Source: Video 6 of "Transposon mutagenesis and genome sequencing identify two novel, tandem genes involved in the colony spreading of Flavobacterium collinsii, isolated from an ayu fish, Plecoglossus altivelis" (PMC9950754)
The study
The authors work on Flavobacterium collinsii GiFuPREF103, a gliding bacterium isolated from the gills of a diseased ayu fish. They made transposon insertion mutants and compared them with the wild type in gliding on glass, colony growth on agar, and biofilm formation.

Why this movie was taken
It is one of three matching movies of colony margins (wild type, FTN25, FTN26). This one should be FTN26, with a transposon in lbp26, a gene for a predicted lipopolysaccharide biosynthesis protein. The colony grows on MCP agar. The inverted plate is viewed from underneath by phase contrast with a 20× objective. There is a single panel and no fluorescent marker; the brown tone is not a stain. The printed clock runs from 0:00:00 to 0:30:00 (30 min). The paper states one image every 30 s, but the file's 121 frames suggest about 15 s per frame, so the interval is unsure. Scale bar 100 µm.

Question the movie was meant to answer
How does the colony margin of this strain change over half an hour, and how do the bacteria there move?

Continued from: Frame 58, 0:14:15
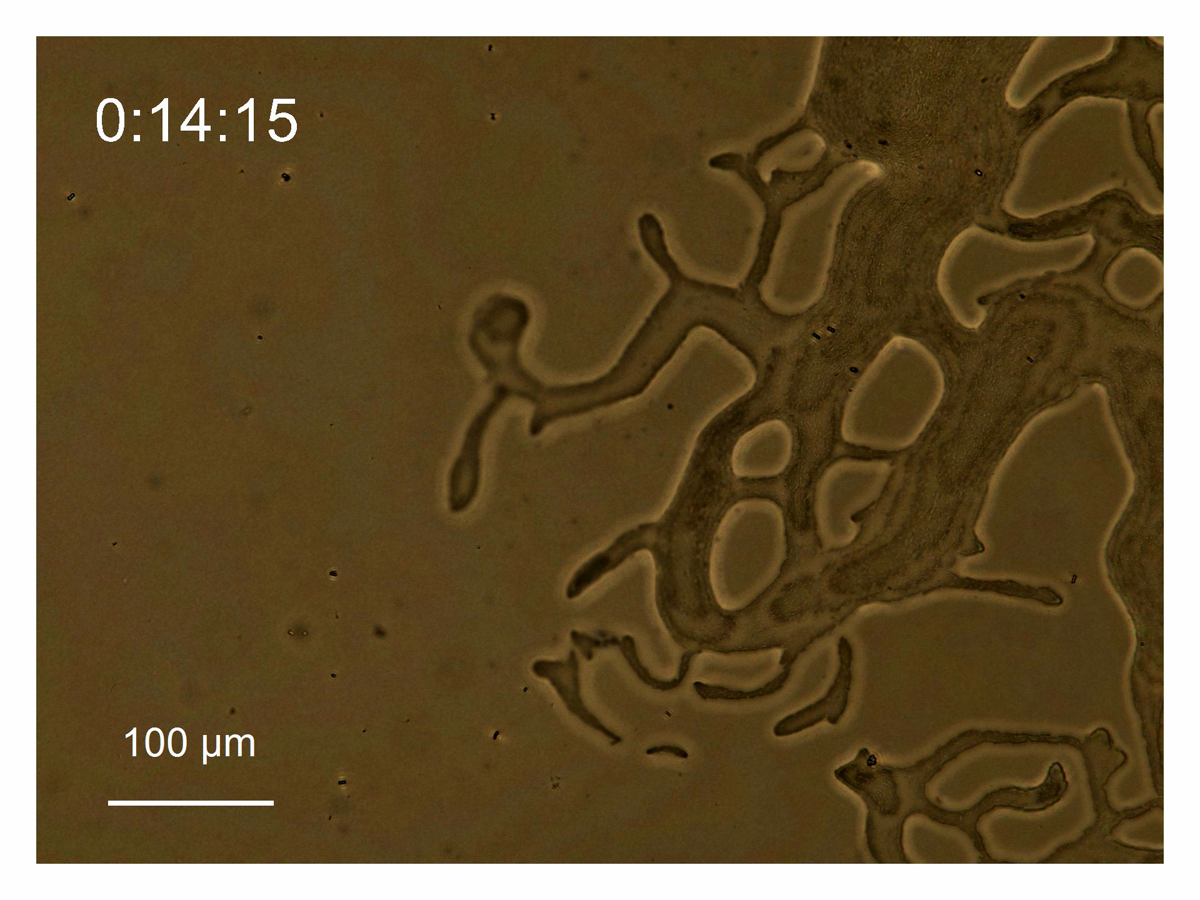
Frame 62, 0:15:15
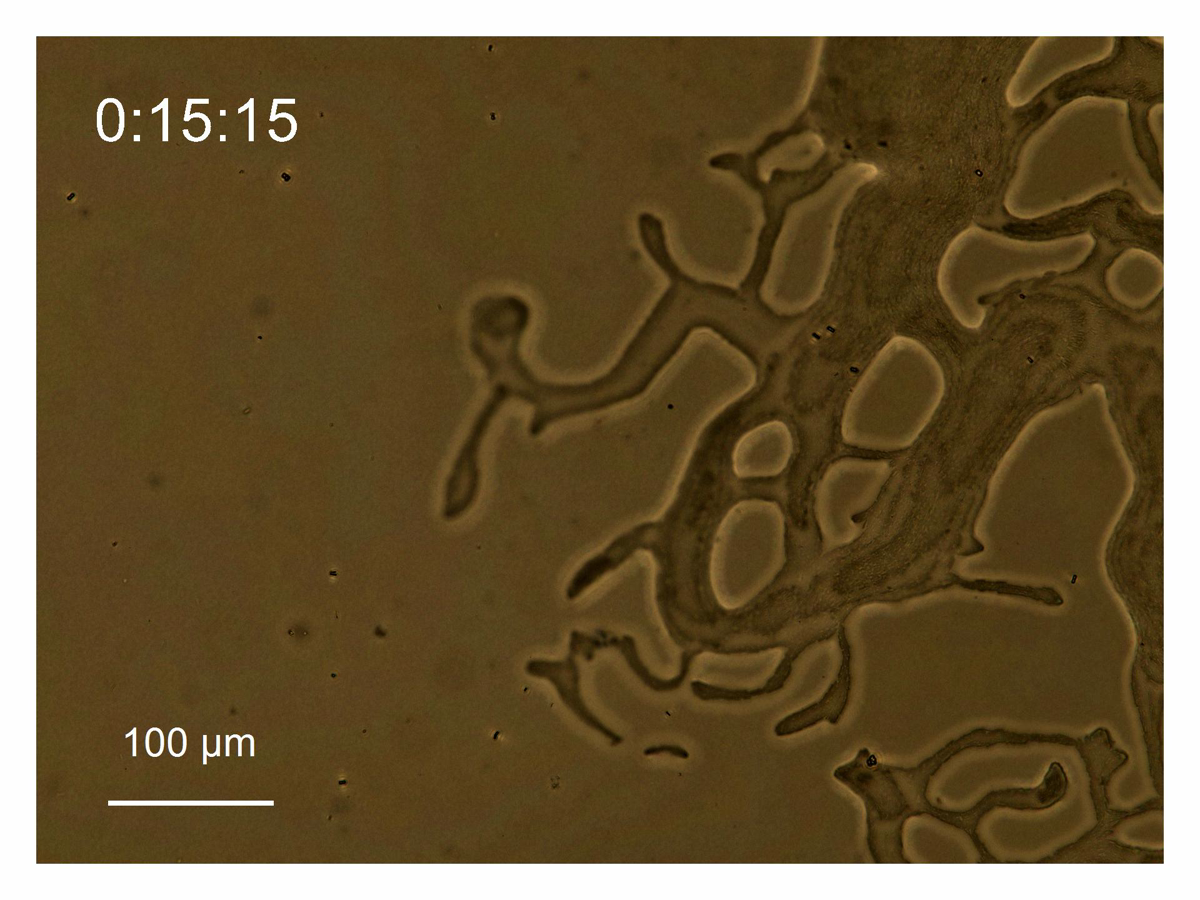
Cells cut off from the colony are being taken back into it. The isolated strand under the right side of the main loop, whose upper end stood just short of the loop, now runs into the trunk, while its lower tip stays nearly in place. It is the second parted strand to rejoin, so separation here looks like a passing state. Cells probably glide across the last few micrometres until the two fluid films coalesce. The forked strand also pushes its outer prong about 5 µm further, and its inner prong now appears to touch the branch coming from the loop, although that contact may not last.

The outer finger gains about 6 µm, keeping its earlier pace. Its club tapers to a point around a paler centre, perhaps as cells line the film's edges and drive the apex forward, but no single cells are resolved. Its shaft remains narrow but unbroken. Dark patches inside the loop's lower wall disperse while its outline holds, consistent with continued internal streaming.

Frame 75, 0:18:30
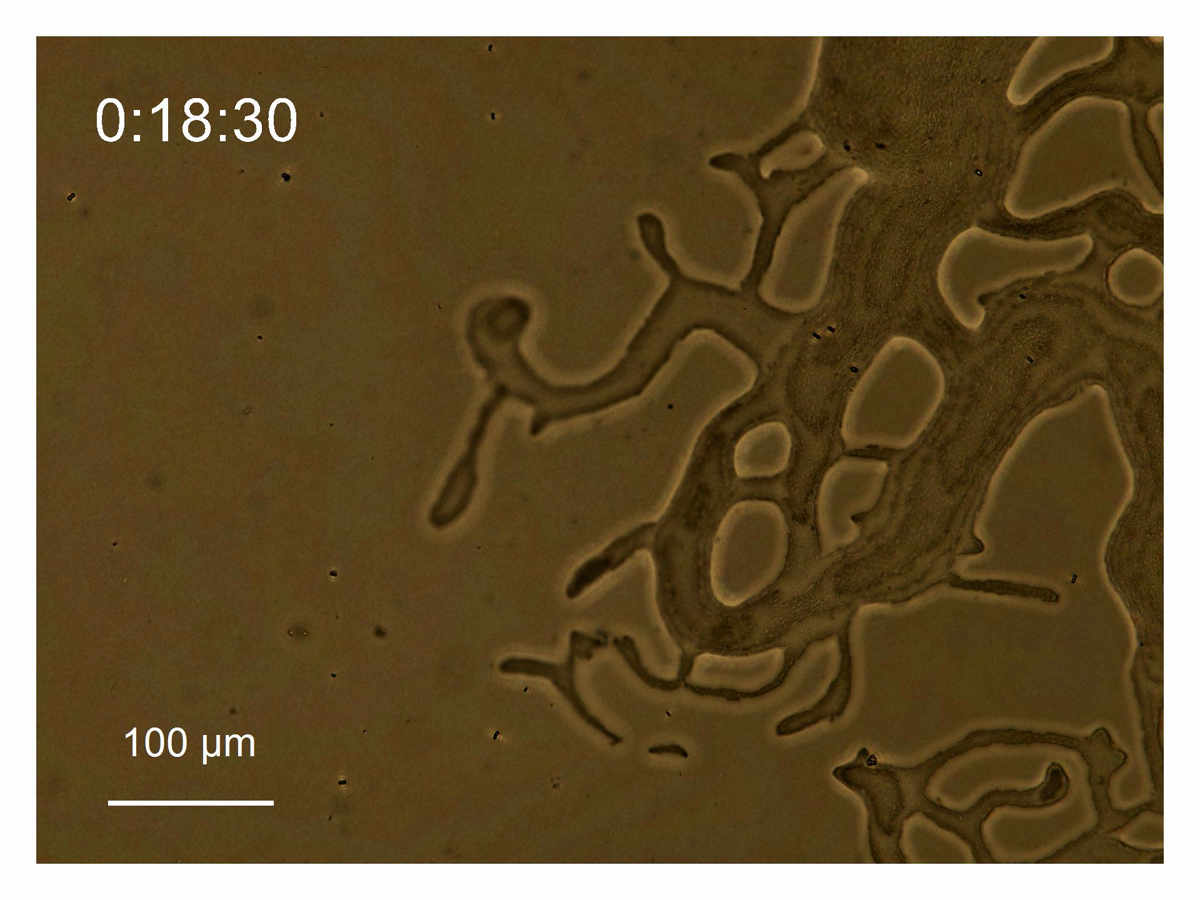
The cells are now putting their outward movement into the detached forked strand, while the large outer finger slows. The strand's outer prong lengthens by about 16 µm, near 5 µm per minute, and becomes straight and slim. Its inner prong loses touch with the end of the loop's branch for roughly a minute, then fuses by about 16:30 with the small cluster of cells there. Behind that cluster the branch itself thins until almost parted, where a few dark specks, probably debris, sit. The strand has therefore gained cells while its link to the loop fails, and it still advances with little or no supply from a trunk, which fits its own gliding cells pulling the film along.

The finger gains only about 10 µm, half its earlier pace or less and mostly early on, as its shaft thins and its swollen end persists. This fits the idea that cells leave the shaft faster than the arm replaces them. The knob does not drain: its outer shoulder pushes out a small spike near 17:00, then draws it back within about a minute.

The strand under the loop, rejoined at one end, now meets the neighbouring branch at the other and encloses an island of agar. In the loop's lower wall a dense patch of aligned cells has gathered, probably having streamed in from the outer wall.

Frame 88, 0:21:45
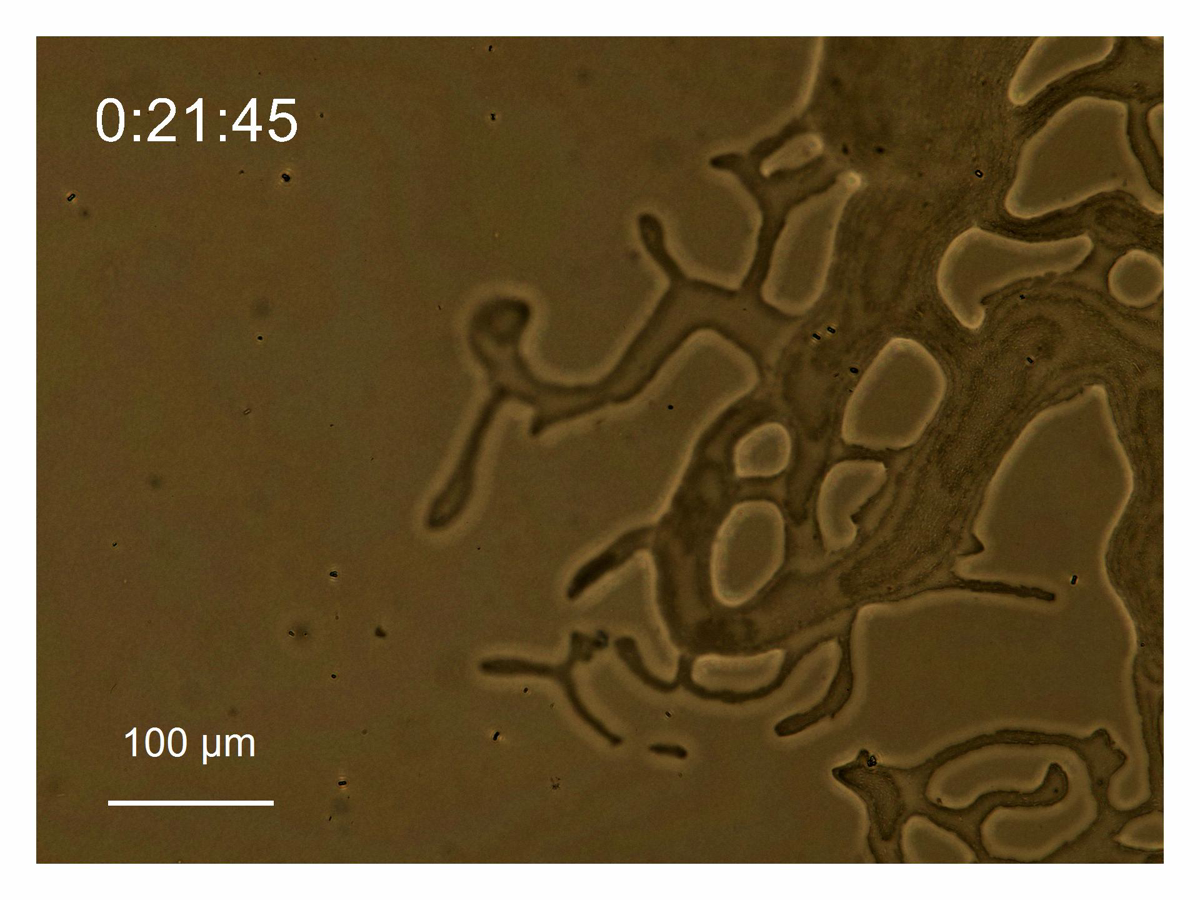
The cells have stopped driving the large finger outward and are redistributing along it instead. Its tip stays within a few micrometres of its starting place, while the beaded, thin shaft fills out to an even width within about 90 s; the club keeps its size. The adjoining arm narrows slightly, so cells probably entered the shaft from there. My earlier supply-shortage explanation is therefore incomplete: the shaft refills, yet the tip does not restart. Perhaps too few cells push together at the apex to deform the film edge.

The detached forked strand keeps moving, its outer prong gaining about 13 µm at roughly 4 µm per minute. The small cluster it fused with is now itself parted from the loop's branch by a bare gap of a few micrometres, so advance does not depend on a visible connection to a trunk. In the lowest ring, the hook's dark tip disperses into a slimmer curve without clear advance, consistent with piled-up cells spreading back along it. The side strand under the main trunk thins and its tip begins to draw back only at the end, probably as some cells leave.

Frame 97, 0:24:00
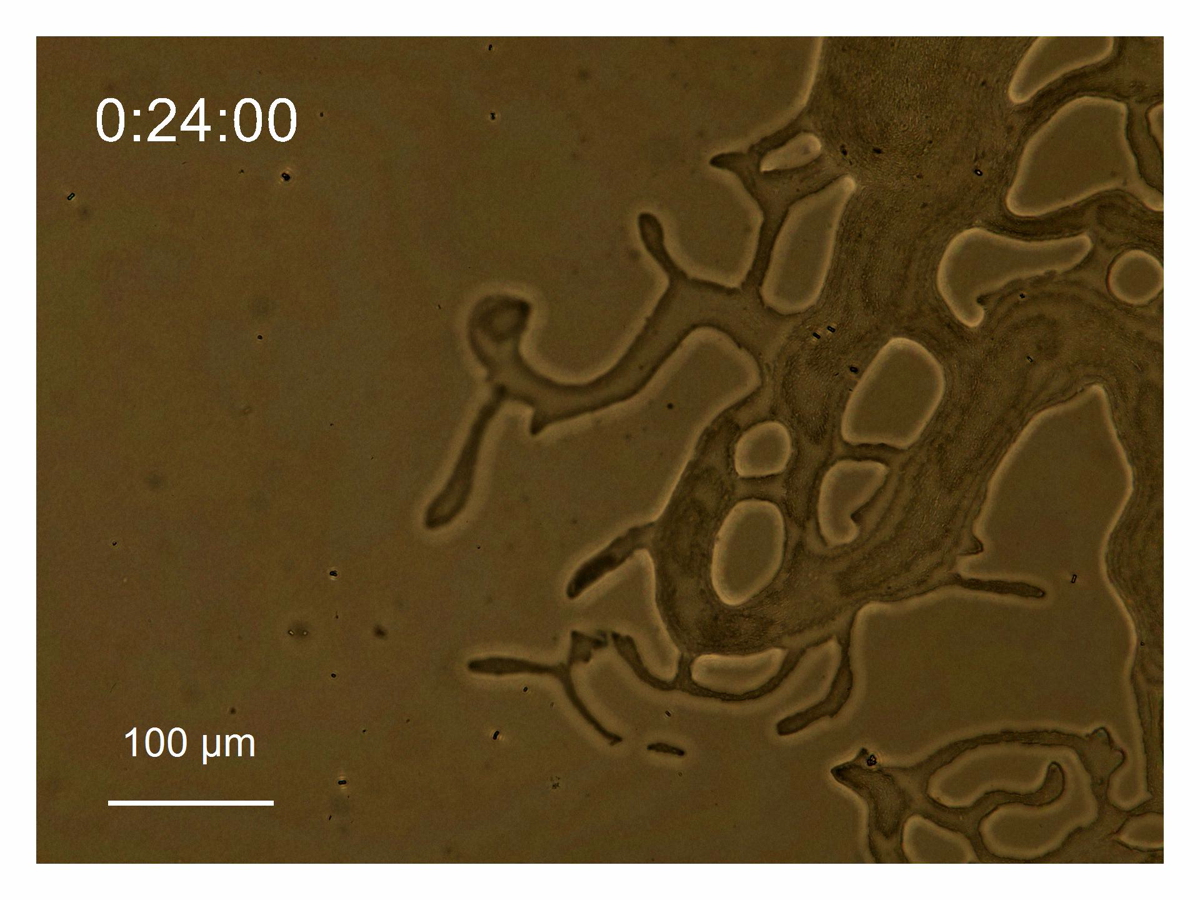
The cells shift within the outer arm without extending it. The stretch of arm next to the large finger, which had narrowed earlier, fills out again by about 3 µm, while the finger itself hardly changes: its shaft keeps an even width, its club persists, and its tip does not measurably advance. A full club alone is therefore not enough to restart outgrowth. The film edge may resist, or the cells there may not be pushing in one direction.

The detached forked strand still advances, but its outer prong gains only about 7 µm, near 3 µm per minute, continuing its gradual slowing. With no trunk to resupply it, a fixed pool of cells may be stretching thin. The gap between the cluster at its base and the loop's branch narrows from both sides, though a join is not clear.

The side strand under the main trunk now draws its tip back by about 7 µm, in line with cells having left it. The trunks and most islands hold their outlines.

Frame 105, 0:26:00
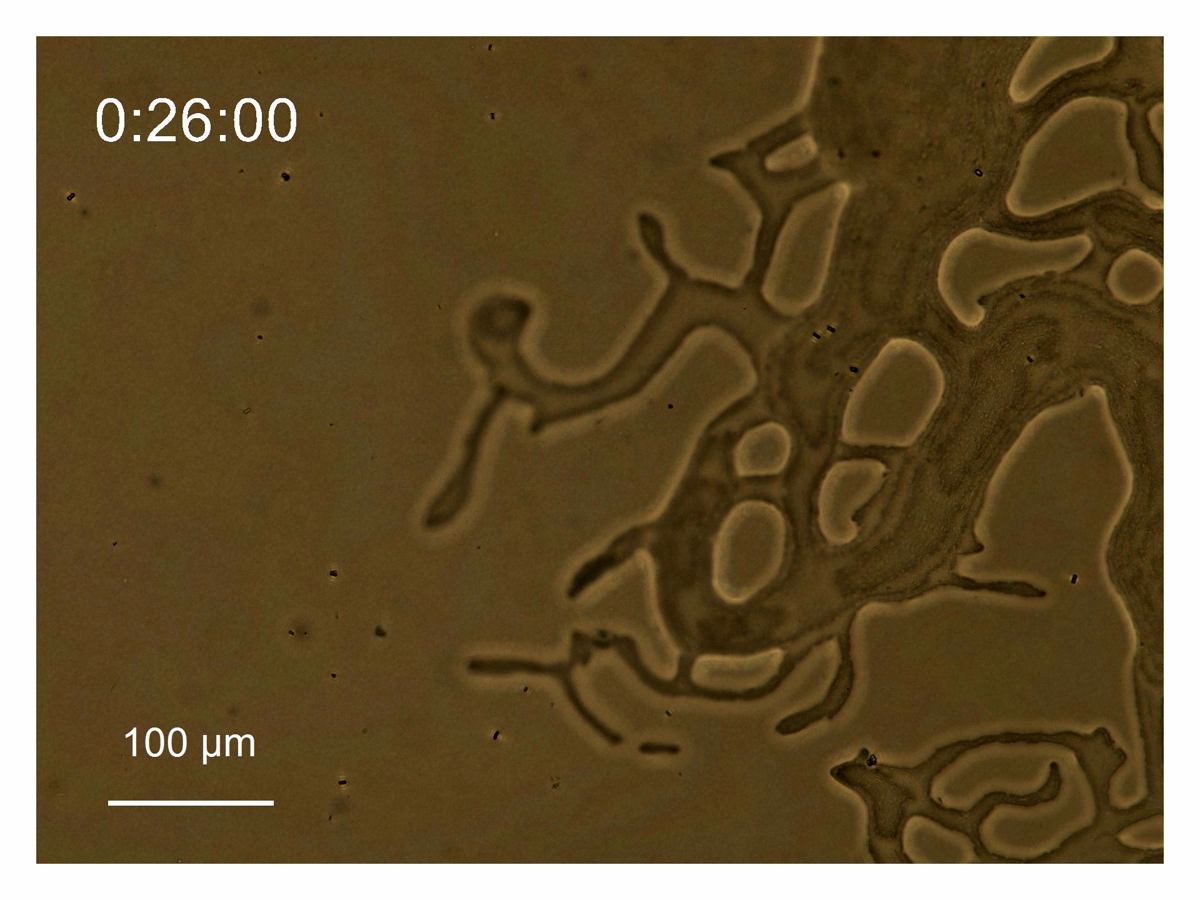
The cells have largely stopped extending the margin and are rearranging within it. The detached forked strand, which kept advancing until now, stalls: its outer prong gains no measurable length over the last minute. The cluster of cells at its base, which had been cut off from the loop's branch by a few micrometres of bare agar, joins that branch again by about 25:45. If that contact holds, the colony has reclaimed another separated group, again probably through cells closing the gap until their fluid films merged. The stall fits a fixed pool of cells reaching its limit, though cells may also have shifted back toward the base.

The large finger's tip stays put while its shaft becomes narrower in the middle and uneven. Cells probably continue to redistribute along it without a coordinated push at the apex. The tiny isolated fragment shifts about 4 µm toward the lower end of the forked strand and straightens, so even a very small group may retain motility, although film forces could move it too. The trunks hold their outlines.

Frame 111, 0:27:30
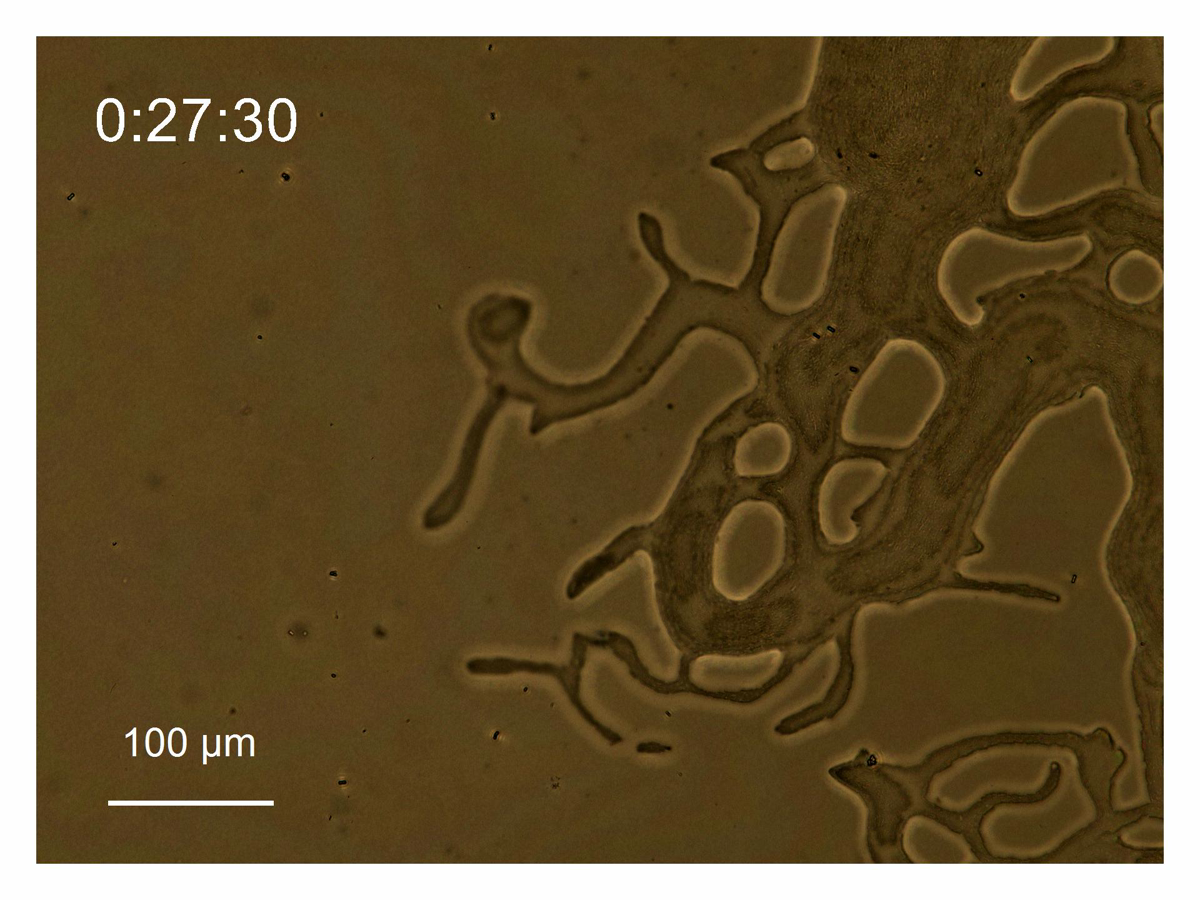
The cells reverse the recent withdrawal of one side branch while the outermost arms still do not advance. The side strand under the main trunk, whose tip had drawn back, extends about 9 µm into the bare area within the last 75 s, speeding up to about 8 µm per minute, and its swollen middle slims as it goes. Cells have probably moved from that swelling into the tip. The tip ends almost exactly where it stood before its retreat, so the group is re-covering ground it had wetted earlier.

In the large finger, the shaft briefly becomes beaded and then fills to a more even width by about 27:00, with the tip fixed. Cells or fluid probably redistribute along it, again without a coordinated push at the apex.

The forked strand's outer prong remains stalled, and its base stays joined to the loop's branch, where the bridge thickens, so that contact has held. The tiny fragment shifts another few micrometres toward the strand's lower end, but a gap remains. Streaks in the trunks look clearer mainly through sharper focus and support aligned packing, not new alignment.

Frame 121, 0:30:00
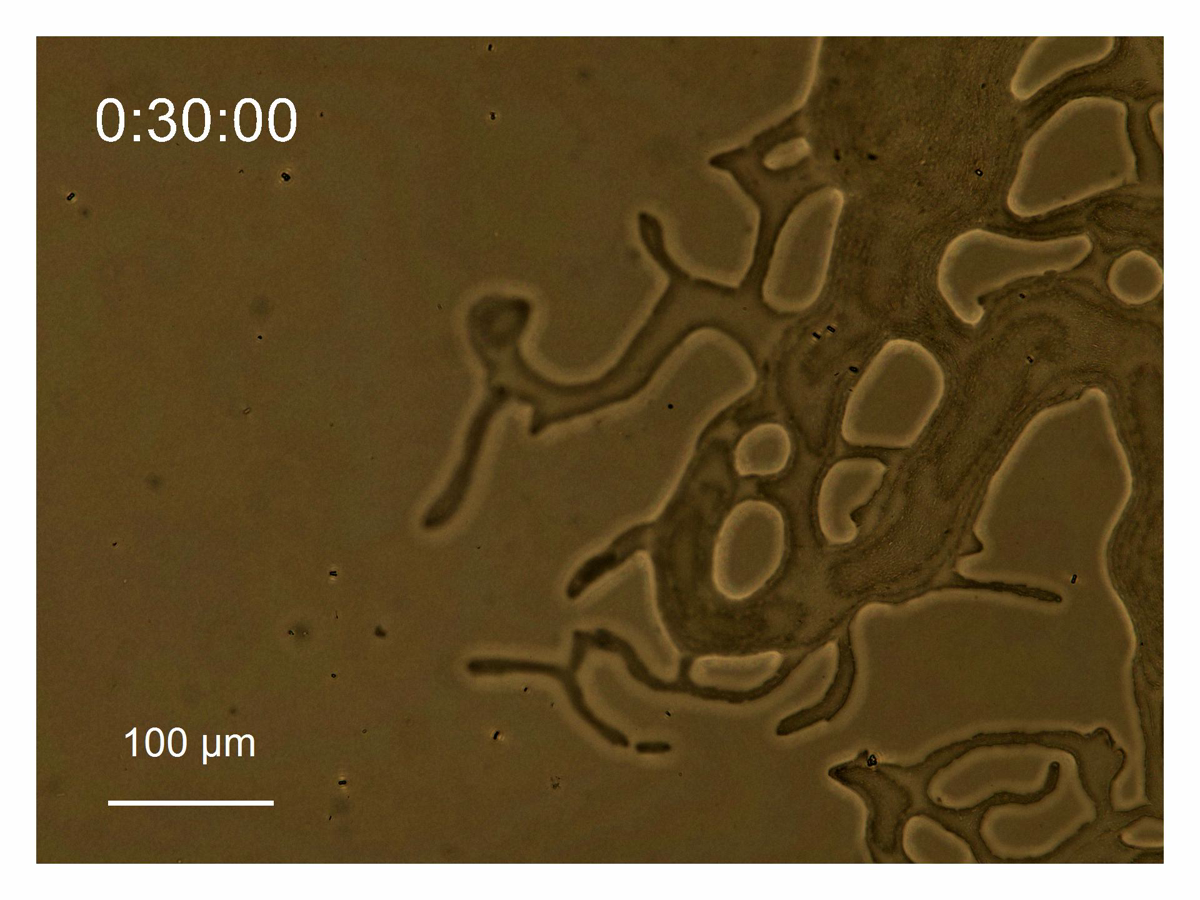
The margin ends the half hour nearly static in outline, with its cells still shifting inside it. The large finger's tip, the forked strand's outer prong and the side strand under the main trunk all hold position. The side strand's latest extension has lasted but stops at its former limit, perhaps because the film edge is pinned there. The one clear advance is at the forked strand's lower end, which lengthens about 4–5 µm toward the tiny fragment and roughly halves the gap. Its base remains joined to the loop's branch, so incoming cells may be feeding it, or cells already in the strand may have changed direction.

The finger's club slims until the finger is almost even in width, without moving its tip, and dark patches in the loop's lower wall disperse, although focus contributes. Cells probably keep streaming within film boundaries that they deform only when enough push together. Over 30 minutes, this strain shows collective, reversible branching with little net spread. Collective motility is therefore not abolished, but single-cell gliding stays unresolved here and any lbp26 effect needs the wild-type comparison.

